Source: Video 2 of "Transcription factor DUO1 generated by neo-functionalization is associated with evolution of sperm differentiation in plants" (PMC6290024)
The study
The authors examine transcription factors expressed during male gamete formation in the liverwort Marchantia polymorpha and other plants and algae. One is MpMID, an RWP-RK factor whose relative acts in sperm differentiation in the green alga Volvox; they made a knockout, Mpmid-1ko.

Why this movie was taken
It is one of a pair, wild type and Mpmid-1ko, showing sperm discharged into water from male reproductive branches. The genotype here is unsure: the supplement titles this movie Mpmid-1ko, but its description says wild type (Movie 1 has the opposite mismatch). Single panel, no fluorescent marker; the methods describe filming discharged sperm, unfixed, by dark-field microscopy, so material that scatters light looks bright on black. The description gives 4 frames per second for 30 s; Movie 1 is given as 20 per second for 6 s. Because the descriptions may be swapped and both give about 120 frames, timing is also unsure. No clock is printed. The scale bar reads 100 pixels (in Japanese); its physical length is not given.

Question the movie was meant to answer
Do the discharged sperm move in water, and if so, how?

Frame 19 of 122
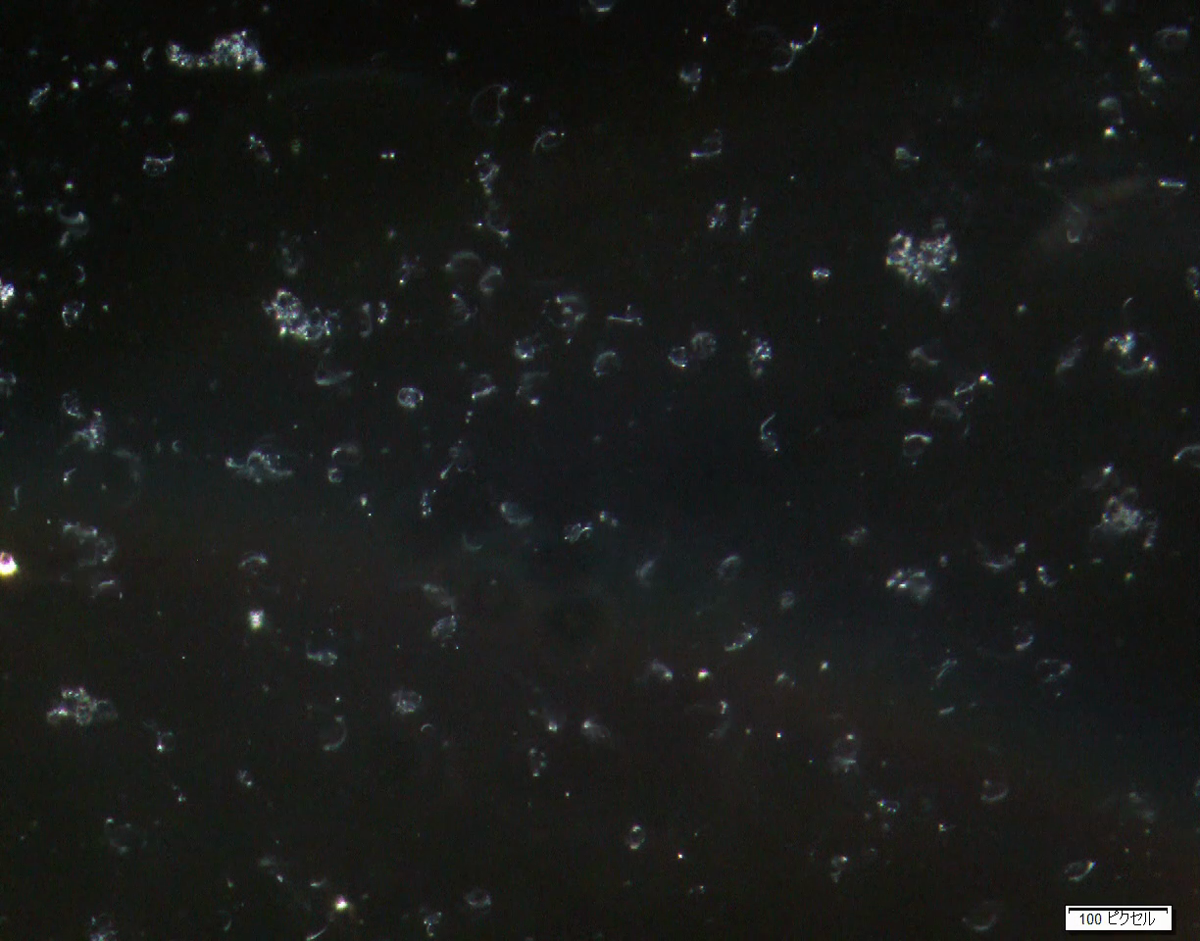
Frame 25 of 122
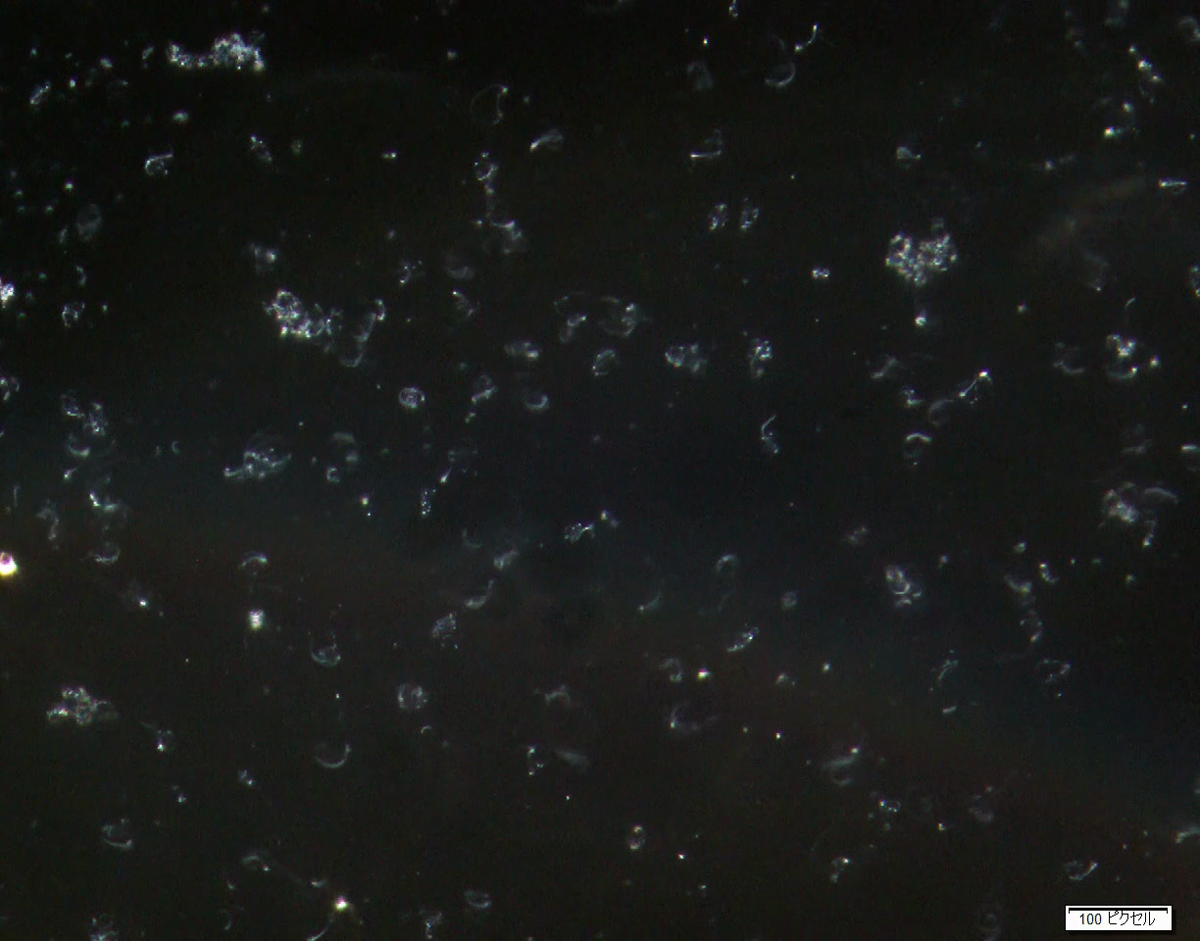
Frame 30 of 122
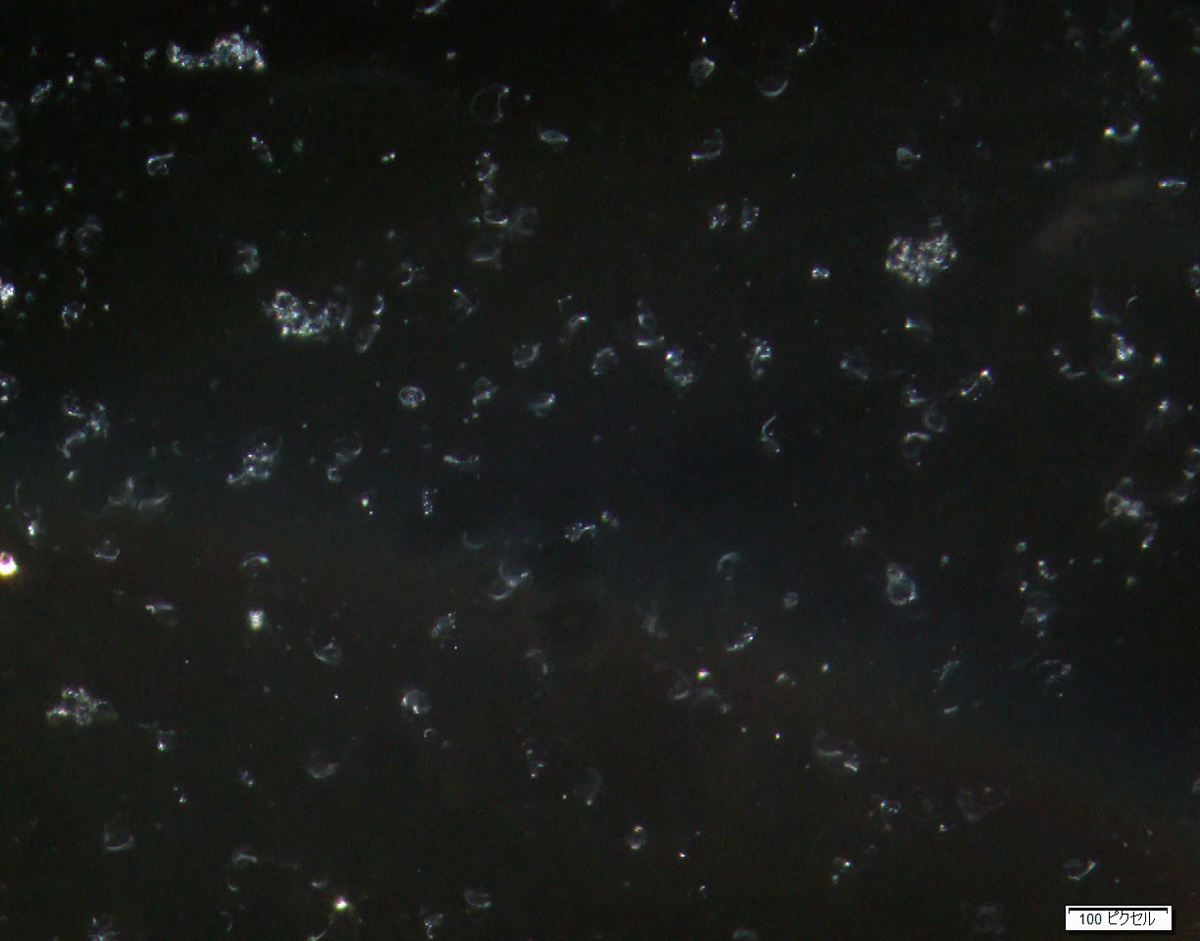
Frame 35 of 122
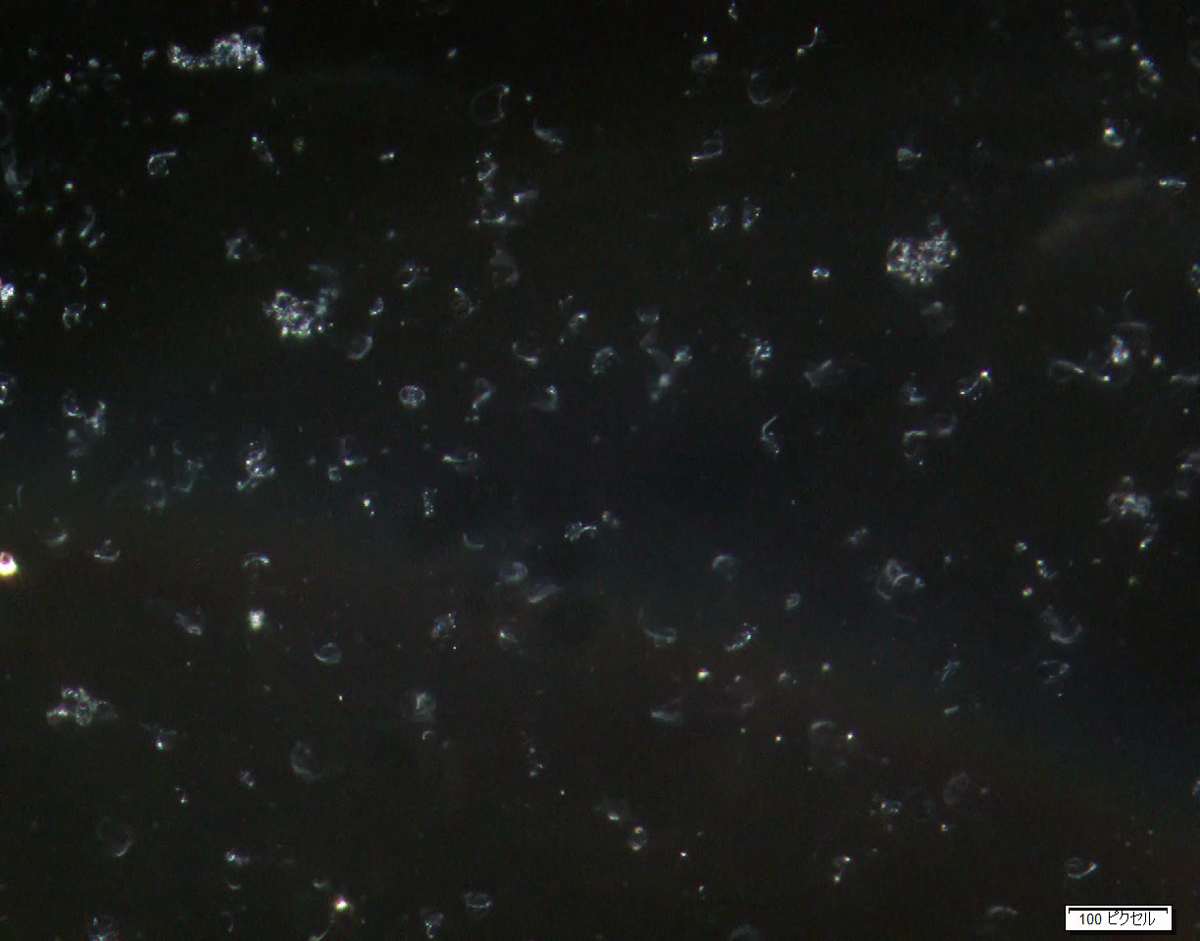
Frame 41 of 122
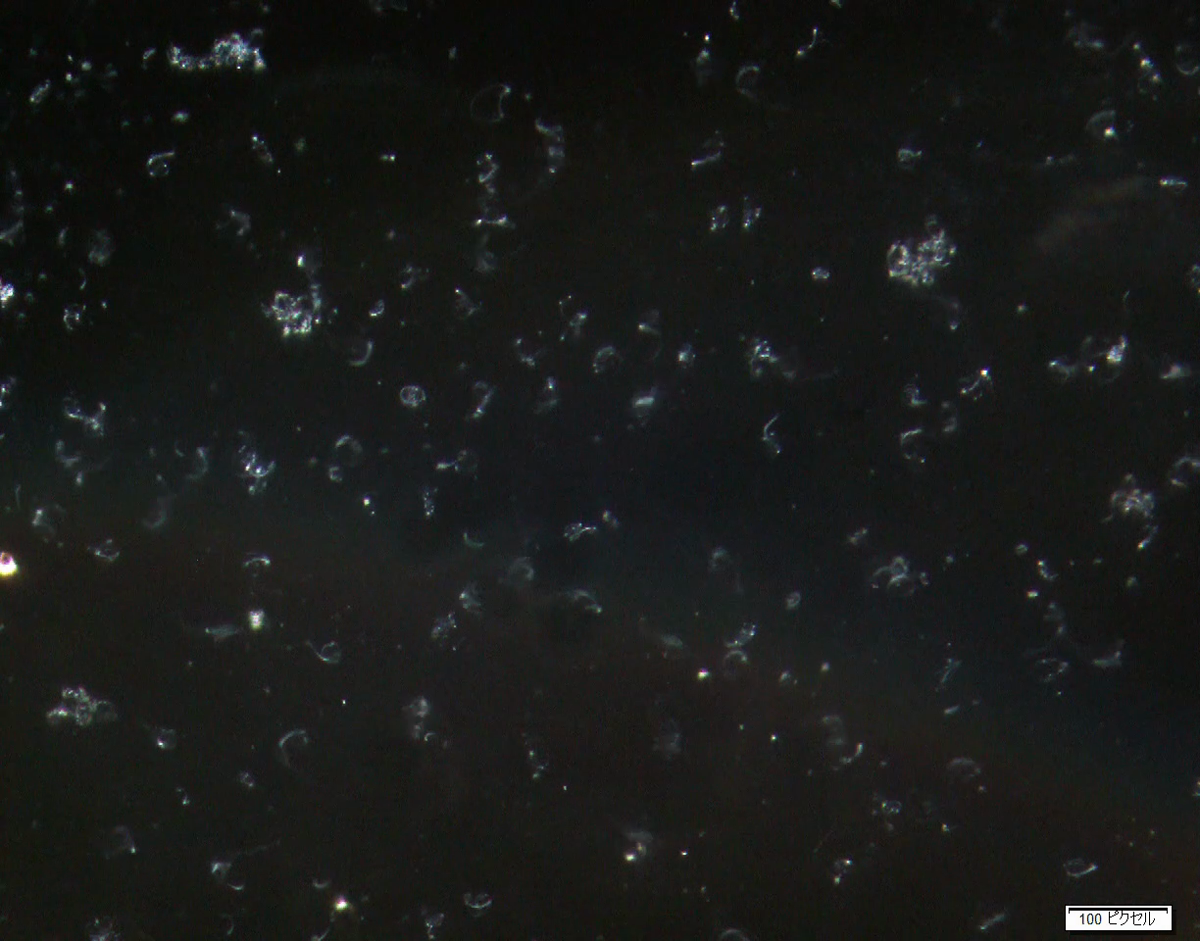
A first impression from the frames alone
A satellite sperm orbits the turning clump slowly, in the same counter-clockwise sense, and may be tethered to it and towing it round. Seen: after leaving the clump's lower edge near frame 19, one sperm never swims away. In the sampled frames it moves in small steps from directly below the clump (about frames 25-32) to lower right (about 54-75) and then right (about 96-112), roughly a quarter turn at a fairly constant distance. It keeps changing outline. A faint line between it and the clump shows in some frames (about 35-42 and 80-94). Near frames 115-122 it drops back down. Its pace is several times slower than that of free swimmers, although it is clearly active. The clump turns the same way. Inference: the sperm may be held by a flagellum or a strand of residual material and act as an outboard motor. The notes instead propose beating sperm buried inside the clump. The reverse is also possible, with the clump turning from within and dragging the sperm.

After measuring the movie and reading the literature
Leashed sperm appear to tow sperm clumps
In a film of liverwort sperm in water, single active sperm hang on faint threads from clumps of stuck sperm, and both unfixed clumps seen with such a sperm drift towards it while turning counter-clockwise, which suggests towing but does not prove it.

Discharged liverwort sperm normally swim off singly. Here many remain in clumps, and the question is whether one lone sperm is tied to a turning clump and tows it. The thread cannot be cut in a film, and the tests of rotation came out null, so force through the thread is inferred.

The satellite stays with the clump from frame 13 to the end, but it swings clockwise first, then a quarter turn counter-clockwise, then back, and its distance from the centre grows. The clump turns counter-clockwise throughout, about 174 degrees, with no camera drift.

The tether is well supported. A faint thread shows in averaged frames. Turning the film to hold the clump still sharpens thread and satellite together, and a thread in frame 1 meets about the same clump point. From frame 67 the satellite keeps 59-60 px, SD about 3, from one clump-fixed point, against SD 12 for typical rim points. Earlier frames cannot make that distinction, contrast is low, and an automatic search for the base failed.

Towing is suggested in 2 of 2 unfixed clumps seen with a threaded sperm. After subtracting local debris flow, the main clump drifts towards its satellite in 6 of 6 windows, but its heading does not follow the satellite better than chance (p about 0.1), and sideways drift is large late on. The second clump is clearer: its sperm passes from upper right over the top to lower left, and the clump moves towards it in 12 of 12 steps, within 23 degrees; the true alignment is the best of 12 shifts. Its positions were read by hand. A third threaded sperm hangs from a clump that hardly moves, probably stuck to the glass.

Rotation remains open. The main clump keeps turning when its sperm falls back, predicted torque does not track angular speed, and no lead or lag beats shifted data. The second clump also turned earlier, with a sperm beside it but no sure thread. Attached or buried sperm may do much of the turning.

The source paper uses the movies only to support normal mutant sperm; the passages, Figs 2, 3 and 6 and supplements examined mention none of this. The nearest paper opened describes mouse sperm tethered to surfaces and each other; eggs turned by sperm are also known. What is left as new is a leashed plant sperm with a clump drifting towards it. Movie 1 showed no clumps for comparison, and genotype, timing and scale are unsure.

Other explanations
1. Beating sperm inside the clump turn and move it, and the satellite is dragged. For: rotation persists in 117-122; no torque correlation. Against: both clumps drift towards their satellites. As a contributor to rotation 0.6; as the whole story 0.2.
2. Untethered sperm circling or trapped hydrodynamically near the clump. For: circling swimmers are common here. Against: thread, clump-fixed distance, derotation sharpening. 0.07.
3. Flow or drift. For: local debris moves (median up to about 0.13 px/frame in most windows, 90th percentile 0.3-1.0), and the untracked-satellite UL patch also moved about 15 px in 85 frames. Against: drift towards the satellite survives subtraction; the two clumps follow different turning headings. As the whole cause of drift 0.1.
4. Different sperm in turn. The hand track is continuous from 13 to 122; before 13 unsure. 0.05.
5. Thread is motion blur or compression. It recurs and sharpens only in the clump frame. 0.04.

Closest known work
Nearest opened: PMC4354980 (passages): mouse sperm loosely tethered to surfaces or to each other in duos and trios, with tethered sperm rotating about the attachment. Same: reversible tethering that alters motion. New here: a plant sperm on a visible thread, with a multicellular clump drifting towards it.
PMC5335560 (opened, passages): sperm bound to mouse eggs rotate them, mostly counter-clockwise. Differs: sperm bound directly, several at once, to an egg.
PMC9338266 (opened, passages): chicken sperm agglutinate into motile bundles with adhered tails. Differs: no leashed satellite.
PMC10004597 (abstract opening only): theory of flagellum-driven beads and attachment geometry. PMC8113191 (abstract opening only): single sperm carrying microcaps.
Marchantia papers found (PMC10808223, PMC8115329, PMC9947651; abstract openings only) concern genes or development; full texts not read.

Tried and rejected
Automatic thread-base detection and line contrast: inconclusive or weak. Torque as predictor of rotation: no correlation. Lead-lag: not distinguishable from shifted data. Clump-fixed distance in 28-64: no better than the centre. Main-clump heading against bearing: not significant. A check crashed and its frame 13-25 window is a segmentation failure; replaced by a check. Clumps LL and UL, with no satellite tracked, turned about 8 and 6 deg, but may be stuck, were not searched for threads, and the later UL track failed: weak controls. First right-clump tracker had NCC 0.72 and was not used. My earlier reading that the second clump turned before any satellite was there is withdrawn: a sperm lay beside it. Real speeds not attempted: timing and scale unsure.

